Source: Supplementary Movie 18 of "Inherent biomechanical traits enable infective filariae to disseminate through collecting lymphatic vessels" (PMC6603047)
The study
The authors fluorescently label live nematodes, inject them into the skin of mice and image their behaviour there. They compare infective larvae of a parasitic filaria, Litomosoides sigmodontis, with nematodes isolated from soil, which are not parasites of vertebrates.

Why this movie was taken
It belongs to the soil-nematode experiments. About 30-50 nematodes labelled with TRITC (red) were injected into the dorsal skin at the tip of the ear of an anaesthetised female BALB/c mouse. The ear was filmed under a fluorescence stereomicroscope through intact skin, without surgical exposure or antibody staining before imaging. The paper does not say what the green channel shows here; with no stain applied, it may be tissue background. Single panel. The clock at top right gives elapsed time, from 0 to about 11 min 15 s over 45 frames (roughly 15 s apart); top left is time of day. No scale bar is visible, and no structures are labelled.

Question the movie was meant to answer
What do the injected soil nematodes do in the ear skin over time, and how does any movement vary in speed and direction?

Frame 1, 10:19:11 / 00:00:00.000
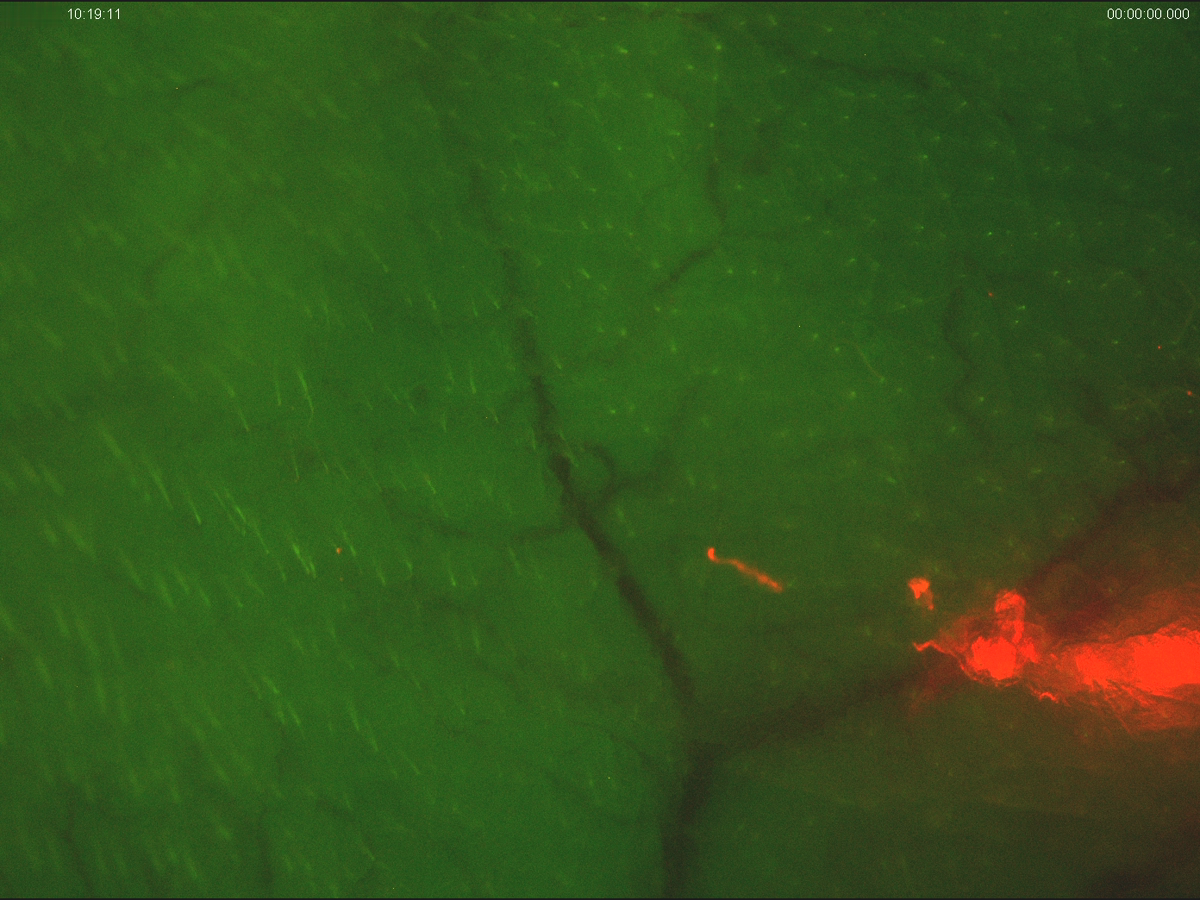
The system is a soil nematode inside living mammalian skin, a habitat it did not evolve to enter. Nematodes have only longitudinal body-wall muscle, working against a pressurised body cavity and an elastic cuticle; alternating contractions bend the body, and bends pushing against the surroundings give thrust. The ear dermis surrounds the worms with collagen, interstitial fluid, blood vessels and lymphatics. The experiment asks whether general nematode locomotion is enough to travel through this tissue, or whether that takes a parasite's specialisations.

The branching vessels stand out dark, probably because haemoglobin absorbs light, while the repeated slanting streaks and dots are probably autofluorescent hairs or follicles. Most TRITC sits in a dense deposit, presumably the injection site, where crowded worms cannot be told apart from any dye released into the tissue. A wavy thread protruding from its margin is probably a worm with its body bent. Beyond it, a compact, folded labelled object may be a coiled worm, and farther out toward the large vessel lies a slender worm with one hooked end. These outliers have either crawled out or been carried by injection fluid. Bent posture alone does not prove active movement, so the coming frames must decide.

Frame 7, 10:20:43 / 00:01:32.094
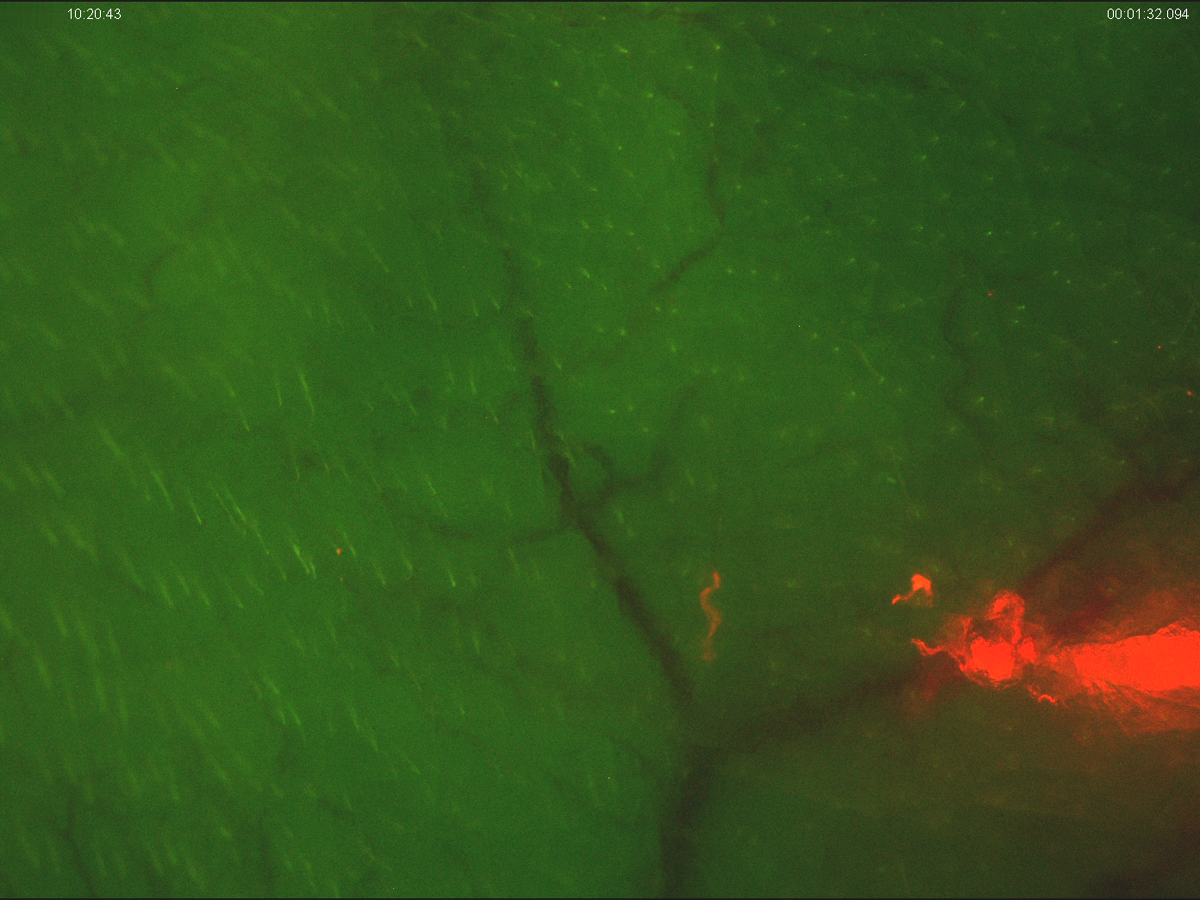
The free soil nematode is crawling under its own power, showing that general nematode undulation can move a worm through this dermis. It starts with its hooked end leading, throws its body into waves, then turns sharply and heads toward the vessel fork. The rest of the body follows around nearly the same corner, as in undulation through a channel or a resistant matrix, whereas drifting fluid would not send one worm around a bend while vessels and deposit stay put. Its front covers about one body length in the first minute, then slows; its rear draws up into new bends. The leading half grows fainter, perhaps because it is angling deeper.

The compact object is indeed a worm: it partly unfolds and pushes one thin end away from the deposit, while its folded bulk barely travels. The worm at the deposit margin also flexes without leaving. Activity and displacement therefore differ between neighbours, perhaps through local confinement or worm condition. What triggered the turn, including any role for the nearby vessel, remains unknown.

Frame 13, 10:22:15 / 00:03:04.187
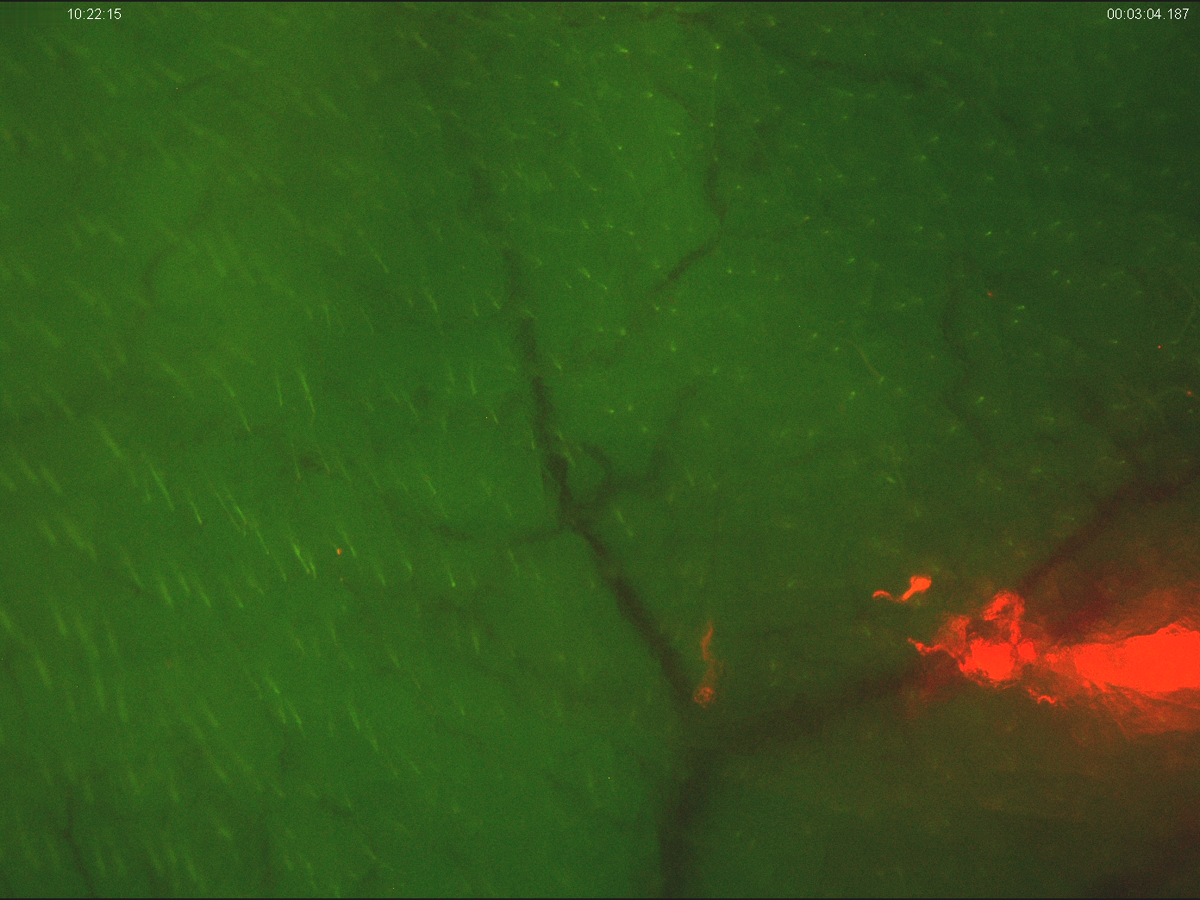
The free worm keeps crawling toward the vessel fork but loses speed, so propulsion through this dermis is uneven. Its front advances mainly at the start of the interval, as the body straightens. It then gains little ground while the body keeps bending, and its rear catches up, for a net shift of roughly half a body length. The leading end now curls beside the large vessel. Denser connective tissue around the vessel may resist it, or the worm may be probing for a new path; the flat view cannot show whether it lies beside, above or below the vessel.

The folded worm does the reverse: it first flexes and refolds almost in place, then, in the last half minute, pushes its thin end farther from the deposit. Its bulk tightens without moving, and the protruding part lengthens, as if body were being paid out from a fold that serves as an anchor. The worm at the deposit margin still flexes without leaving, so bending alone does not guarantee travel; a body probably also needs suitable purchase.

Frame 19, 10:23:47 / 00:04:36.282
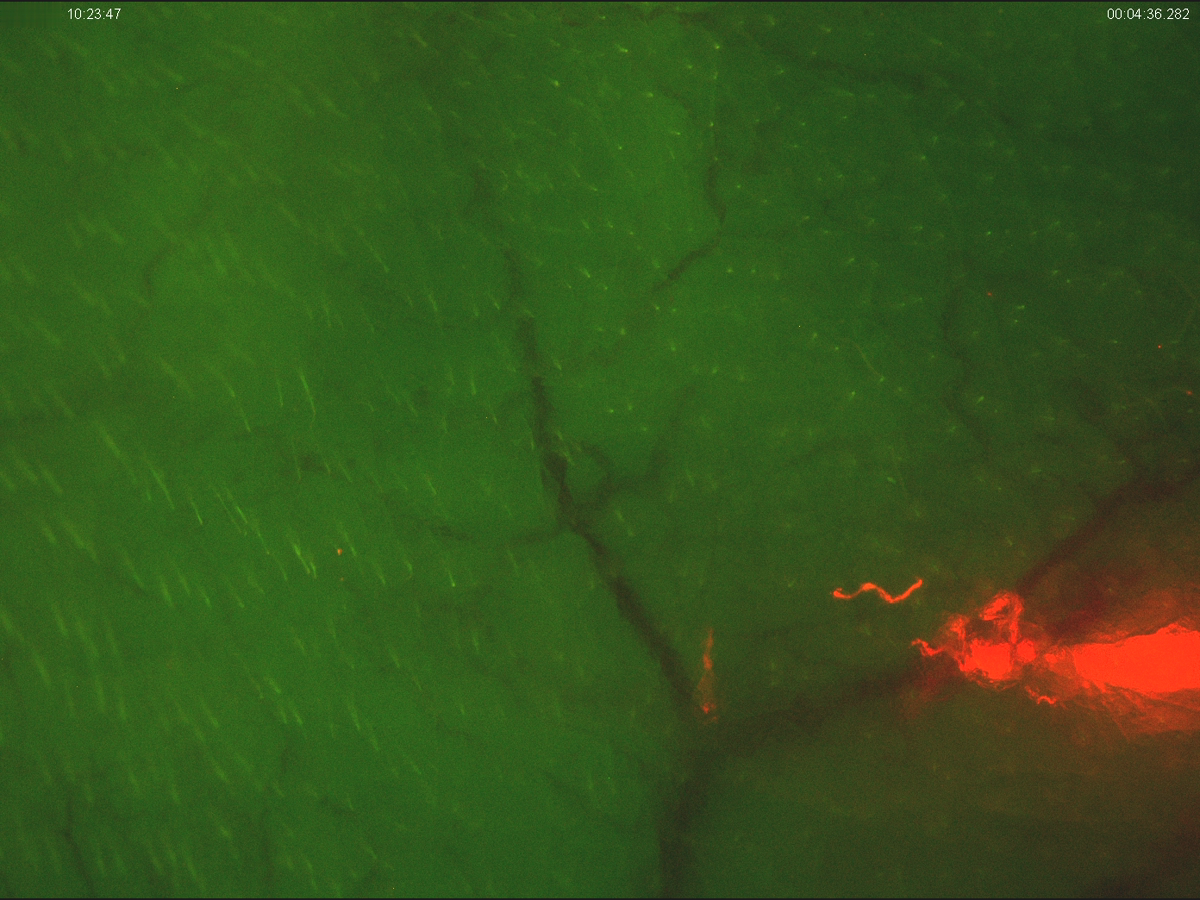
The folded worm converts its coil into forward travel, uncoiling into an open wave with its thin end still leading away from the deposit. The leading end advances fairly steadily, by just under half the worm's final extended span, while the trailing end barely leaves the old fold. This supports the idea of body being paid out from an anchored rear. The trough beside the former coil stays almost fixed in the tissue as more body passes through it, as expected if the worm pushes sideways against a resisting matrix or follows a channel it has opened. The coil was therefore a reversible posture; a lasting trap or injury is unlikely.

The free worm has nearly stalled beside the large vessel: it repeatedly bends and straightens but gains little ground, so its muscles still work while thrust is not becoming progress. Poor grip, local resistance or reversals in bending direction could each explain this. The worm at the deposit margin likewise flexes without leaving.

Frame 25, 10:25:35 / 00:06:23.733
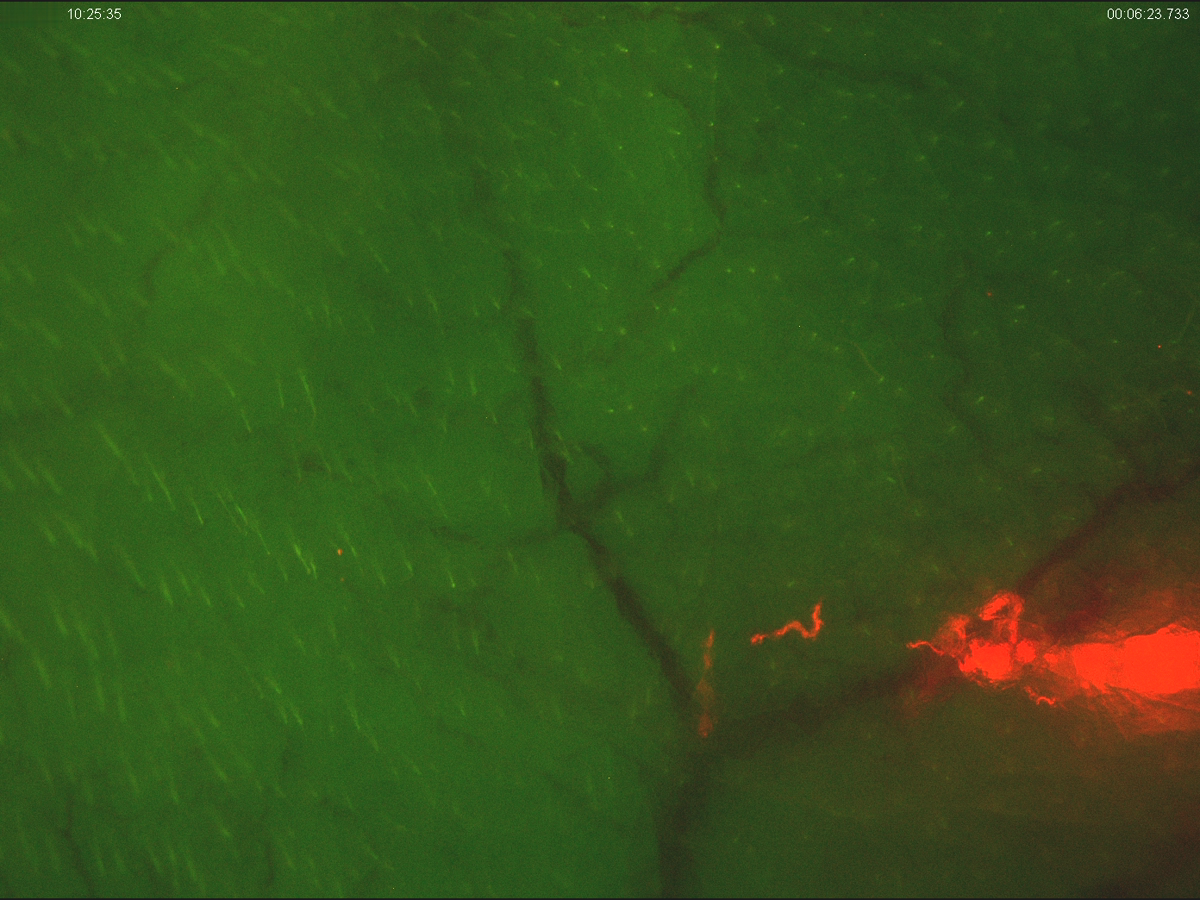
The uncoiled worm now frees its rear from the old fold and travels as a whole, shifting by about one extended body span toward the large vessel. It goes in a burst: after little progress, the leading end bends toward the vessel branch, then resumes roughly its earlier heading and covers about half a span within some 15 s. It slows again and, over the last half minute, mostly flexes. The step made by the leading end stays nearly fixed in the tissue while the body slides through it, strengthening the case for a resistant matrix or an opened channel. The burst probably reflects better grip or an easier path, though a change in muscle drive is also possible.

The free worm is not fully stuck: its front extends modestly toward the vessel fork while its rear holds position, so it lengthens by straightening. The worm at the deposit margin straightens its exposed part but stays attached to the mass. Two worms heading toward the same vessel does not establish attraction.

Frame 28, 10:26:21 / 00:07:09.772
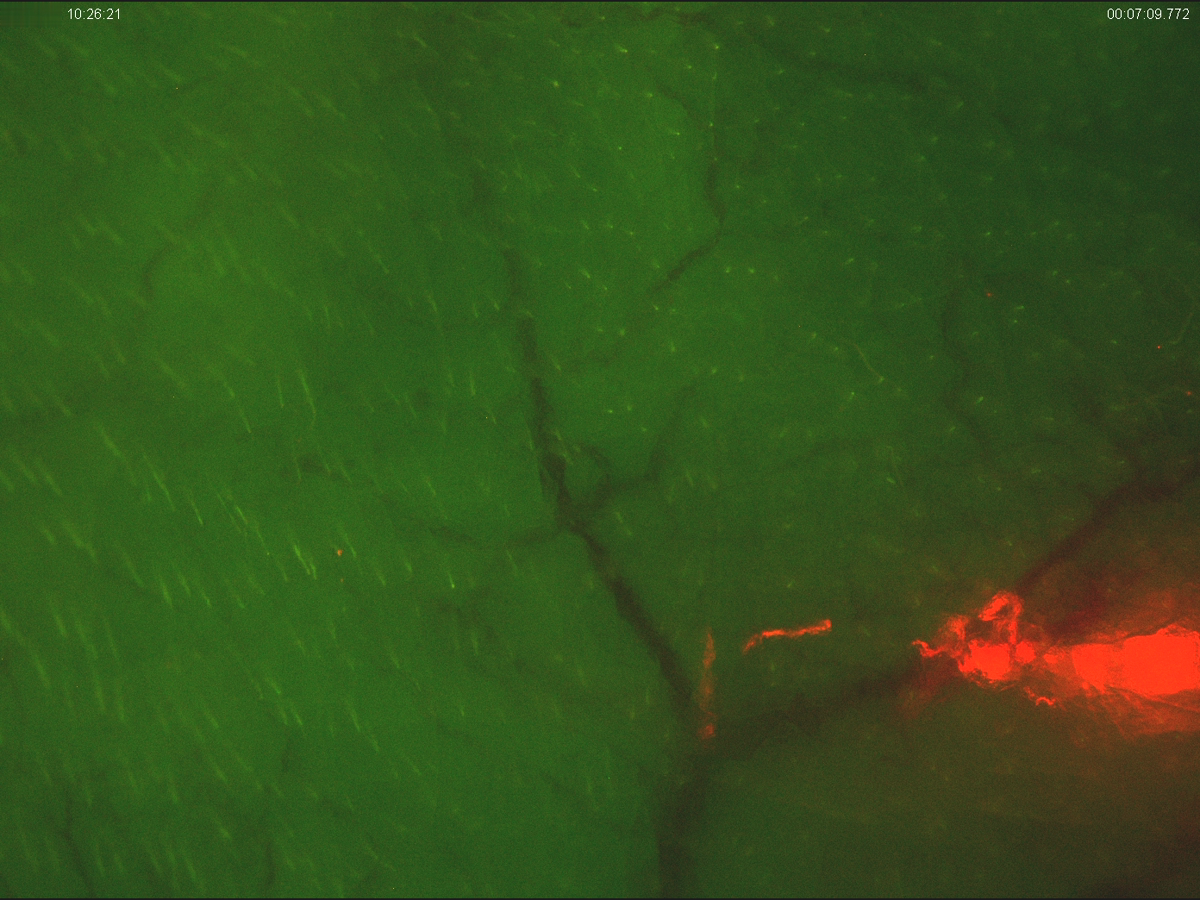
The uncoiled worm pauses its travel and straightens in view, so its muscle activity changes body shape more than position. Its rear hook swings out of sight into line with the trunk, and its body waves flatten over about 45 s until most of the body looks nearly straight. Its end-to-end span grows by only about a tenth, because the two ends move slightly apart: the leading end creeps forward and angles toward the vessel fork, while the tail shifts back toward the deposit. Its visible midline meanwhile gets about a tenth shorter, and the tail ends in a bright knob. The body has therefore probably not straightened fully; some bending has probably rolled or tipped into depth. With few bends left to push sideways in this plane it makes little headway. Lower muscle drive, a roll about its long axis, or a reset between bouts of crawling could each explain this.

The loss of the step in its body qualifies the last note: any channel there is not rigid enough to hold the worm's shape. The free worm flexes without net progress beside the vessel. The worm at the deposit margin draws its exposed end back slightly into a sharper bend, still active but not leaving.

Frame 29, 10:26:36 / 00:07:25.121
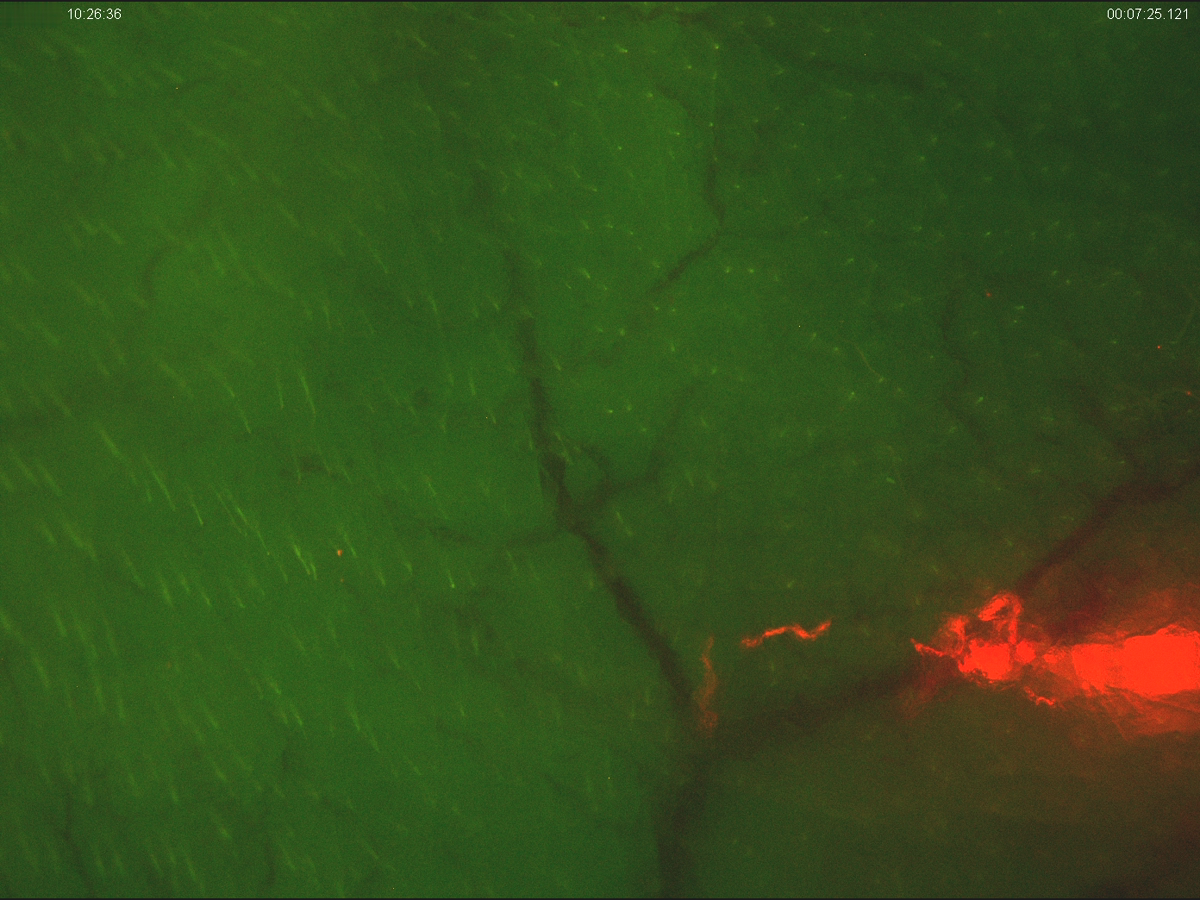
The uncoiled worm shows a bend again after its flattened pause, so the straight look was brief. Within about 15 s a sharp trough forms in its rear half, while its leading end swings away from the vessel fork and back toward the trunk's line. A thin tail tip reappears, and the visible body regains about a tenth of its length. Some of this bend may therefore have been hidden in depth and rolled back into view; fresh contraction of body-wall muscle on one side is the other likely source. Neither end makes clear headway, so this is a change of shape without travel. The new bend could restore sideways purchase for another bout, but one step cannot show whether a wave is passing along the body. The leading end's earlier turn toward the fork now looks more like a transient swing than a committed change of course.

The free worm beside the vessel also rebends, drawing its two ends closer together without progress. The worm at the deposit margin does the opposite, straightening its kinked exposed part while staying attached. Such different, simultaneous shape changes point to each worm's own muscle activity, since a shared tissue movement would probably displace them together.

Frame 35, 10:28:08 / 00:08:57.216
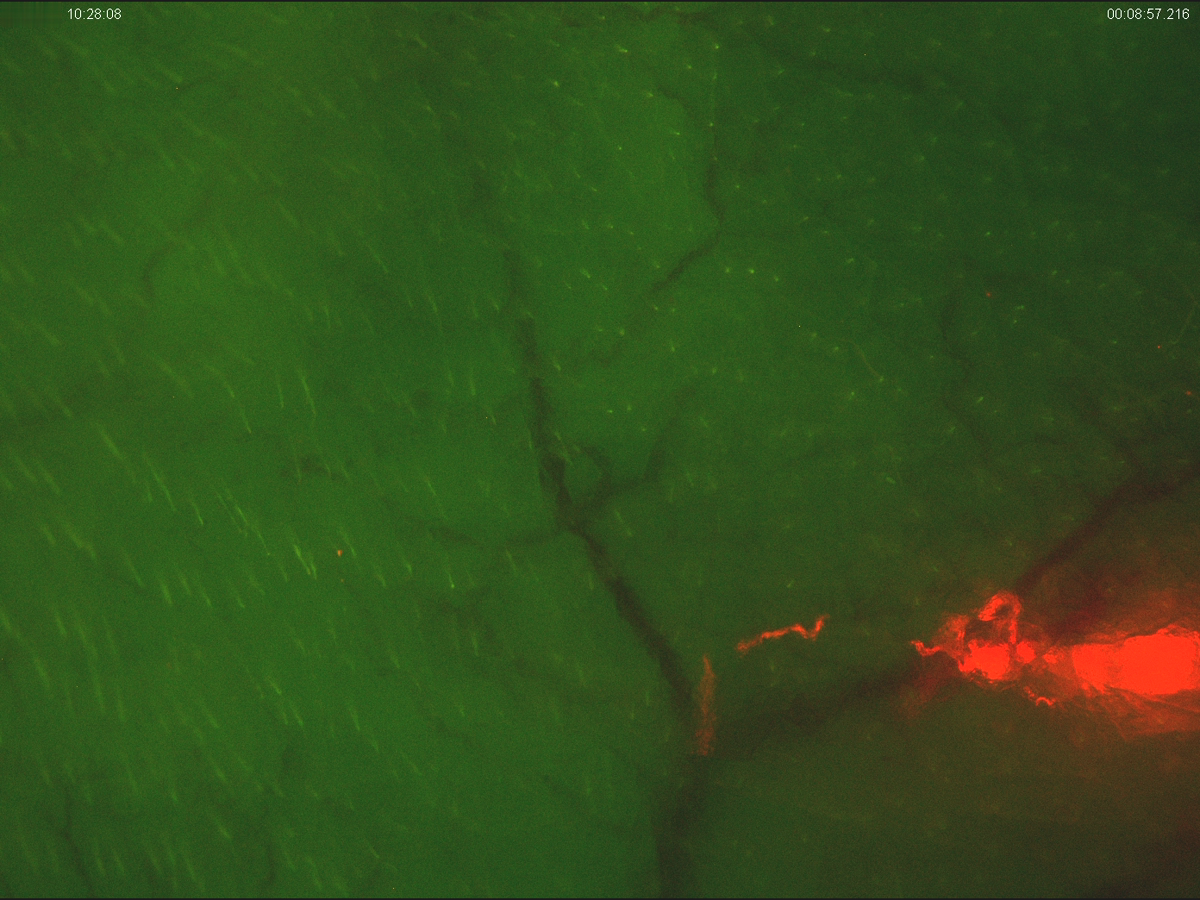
The free worm beside the large vessel gets moving again, so its stall was temporary and the tissue there is no fixed barrier. Over the interval both ends shift toward the vessel fork by just under a fifth of a body length. The leading end goes first, reaching over the junction while the rear holds and the body lengthens; only in the last half minute does the rear draw up behind it. This extend-then-follow pattern fits body-wall muscle driving the worm along a path of lower resistance. It is slow, under 1 micrometre per second, unlike the other worm's earlier burst. Whether the worm tracks the vessel wall or merely passes above or below it cannot be told.

The uncoiled worm barely travels. Its new rear bend persists, the short limb behind it becomes steeper, and the leading end swings slightly back toward the fork. A bend held near one place for 90 s gives little sign of a wave passing along the body, so rebending did not start another crawling bout here. The worm at the deposit margin kinks again and stays attached. The neighbours have thus swapped roles, which points to intermittent, individual bouts of progress.

